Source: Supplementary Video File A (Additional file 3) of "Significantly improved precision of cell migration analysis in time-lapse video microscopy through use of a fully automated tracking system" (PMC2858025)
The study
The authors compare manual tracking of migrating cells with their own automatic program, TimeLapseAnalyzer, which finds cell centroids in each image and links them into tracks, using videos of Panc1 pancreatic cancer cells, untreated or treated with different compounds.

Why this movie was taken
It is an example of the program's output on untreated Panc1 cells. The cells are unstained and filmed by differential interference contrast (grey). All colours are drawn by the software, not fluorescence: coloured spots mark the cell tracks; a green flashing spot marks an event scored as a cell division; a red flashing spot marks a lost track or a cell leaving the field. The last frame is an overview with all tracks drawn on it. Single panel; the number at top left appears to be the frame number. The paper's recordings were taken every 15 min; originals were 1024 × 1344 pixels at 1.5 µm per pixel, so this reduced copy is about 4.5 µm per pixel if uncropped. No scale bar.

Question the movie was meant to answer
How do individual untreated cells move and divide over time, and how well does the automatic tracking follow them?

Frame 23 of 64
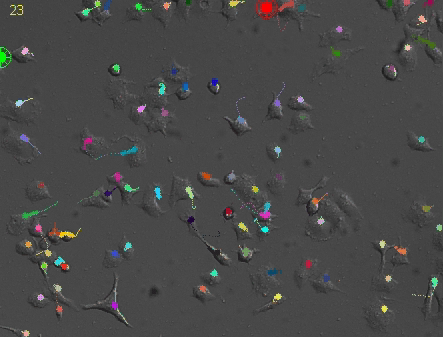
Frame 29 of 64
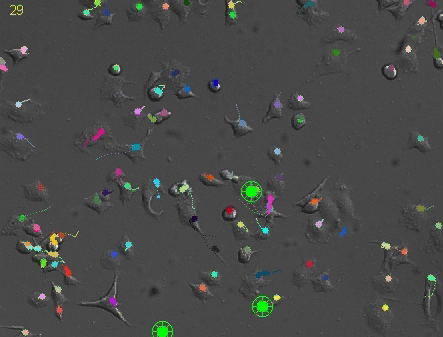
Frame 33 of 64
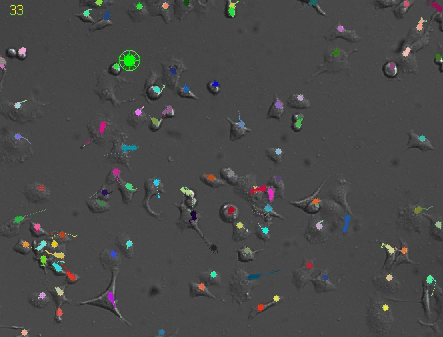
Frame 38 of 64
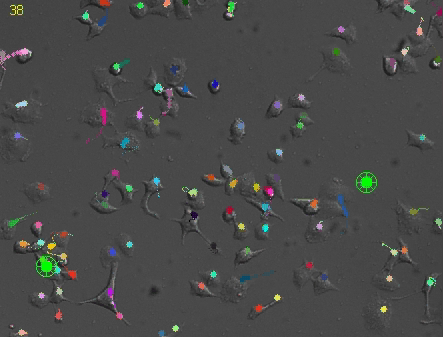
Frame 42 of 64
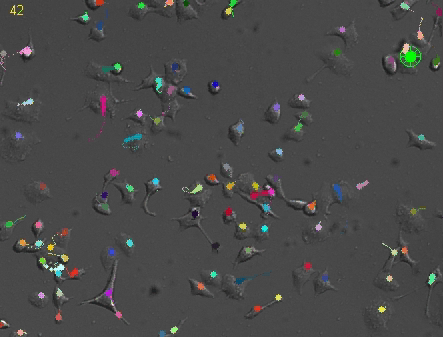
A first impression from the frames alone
A cell stays round for about six hours, shows a large lobe first at one pole and later at the other, then spreads as a single cell. Frames show: the cell is a smooth sphere from about frame 24 to 46. It carries a bright lobe at its upper end at frames 47-49, is compact at frame 50, and carries a lobe at its lower end around frames 55-56. It flattens as one body by about frames 59-63. Established knowledge: contractile imbalance between the two polar cortices can make a dividing cell swing its volume from pole to pole, which can end in failed cytokinesis. Slippage out of a long mitotic arrest also gives a single spread cell. Inference: the lobe swapping poles fits an unstable cytokinesis better than random blebbing, so this untreated cell may have become tetraploid or binucleate.

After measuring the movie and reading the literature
Round cell pinches in two; ending cannot be read
An untreated pancreatic cancer cell stayed round for about six hours, pinched into two bodies that shifted around each other for about two and a half hours, and then flattened into one outline that could be a single cell with two nuclei or two touching daughters, whereas all five ordinary divisions that could be followed ended as two visible bodies.

What cannot be tested comes first. The cells carry no DNA label, no nucleus is resolved, the software's marker covers the waist, and the film ends soon after the cell flattens. Whether it became two daughters or one binucleate cell is therefore unread.

What is seen is one cell. It rounds abruptly at frame 23 and stays a smooth sphere through frame 46, about six hours. At frame 47 it becomes two-lobed and is repeatedly so until frame 56, with compact views at frame 50 and partly frame 54. The first reader's lobe that swaps poles is better described as two bodies that shift and foreshorten: both ends are occupied in frames 51 to 54, and the split is near equal at frames 53 and 55 (73/67 and 73/65 px). This optical method brightens one side of a body, so the bright patch does not locate volume (inference). Frames 58 to 63 show one spreading outline without a waist.

Shifting bodies do not by themselves mean failure. A neighbour splits at frame 49, its bodies rotate, read as one compact outline at frames 52 to 54, and flatten as two. In the second Panc1 movie two spheres turn from vertical to horizontal and end as two. Cells that stay round for hours also occur in both movies.

A wider count goes partly against an ordinary division. Of 32 software division marks inspected, only four were clear divisions. With the Movie B cell, five of five readable divisions ended as two bodies, none as one outline; only one of five had a compact interval; and two-lobed stages lasted about four to eight frames against ten here. The four main-movie cases were chosen through marks that require two separate final tracks, so they favour visible separation.

I keep delayed cleavage with daughters in contact slightly ahead (about 45%) of furrow regression (about 38%), with slippage or blebbing at 12%. The cortical mechanism proposed by the first reader is untested. The missing division mark decides nothing, because the program works backwards and merges nearby centroids.

The paper treats division only as a tracking event, and none of its four figures shows this. The nearest opened paper describes a rotating pair ending as one round cell in a spheroid. What would be left as new is at most one more example, in flat culture, with its fate unknown. A histone label or the unmarked original frames would settle it.

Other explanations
1. Furrow ingression then regression, one binucleate cell (about 38%). For: one final outline, aspect ratio 1.1-1.7, against the neighbour's 2.1-2.8 over f57-63; 0 of 5 comparators ended so; longest two-lobed stage. Against: no frame shows a furrow reopening; no nuclei seen; touching daughters would look alike. The missing division mark is weak evidence: centroids within 25 original pixels (about 8 px here) are merged and tracks start only in the last frame or at the border; division marks are also often spurious.
The first reader's pole-to-pole cortical instability is one possible mechanism within rival 1 and is untested; 15-min sampling and the hidden waist prevent measuring volume exchange, and rotation gives similar views.
2. Slippage or late blebbing without a furrow (about 12%). For: long round phase, one outline. Against: two large bodies rather than many small blebs.
3. Rounding without mitosis, such as a sick cell that reattaches (about 5%). Against: the two-lobed stage; not excluded because no nucleus is resolved.

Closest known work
PMC5438690 (opened), nearest: at a Hek293 spheroid surface two daughters moved, the division axis rotated and a unique round cell resulted within 64 min, which the authors say may lead to binucleate cells. Same: rotating pair ending as one outline. Differs: 3D, faster, labelled companion experiments. Left as new here: only a possible single example in flat Panc1 culture, with fate unread.
PMC8065111 (opened): states that unequal pressure between halves destabilises the furrow and cytokinesis fails; polar blebs in control cells. Same: the first reader's mechanism. Differs: labelled, actin regulators depleted.
PMC13660249 (opened): PANC-1 with labelled histone and tubulin; mitosis duration plotted for control and drug; I found no control value in the passages read.
PMC3343085 (abstract only): telomere dysfunction causing cytokinesis failure; not tested here.

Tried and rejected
Using the software's green marks as a set of true divisions was rejected: 4 of 32 inspected marks were clear divisions. The lobe-splitting outline gave one lobe where the marker hides the waist, and for the dividing neighbour at f52-54, so one lobe is not proof of one cell. Applied to the other comparators and Movie B it ran into adjacent cells, so their endings and durations are by eye. The round-cell detector also caught spread and divided cells; no population rate is given. Final area was not used to count cells. The cell at (155,95) was left out of the ending count because the tracks around it become mixed. The stated 1.5 µm pixel would make the 15-px round cell nearly 70 µm wide, implausibly large, so sizes stay in pixels.
Changed on review: my earlier view that shifting daughters are ordinary here rested on two cells, and the wider count (compact interval in 1 of 5, single ending in 0 of 5) went against it. I lowered ordinary division from 60% to 45% and raised regression from 25% to 38%.

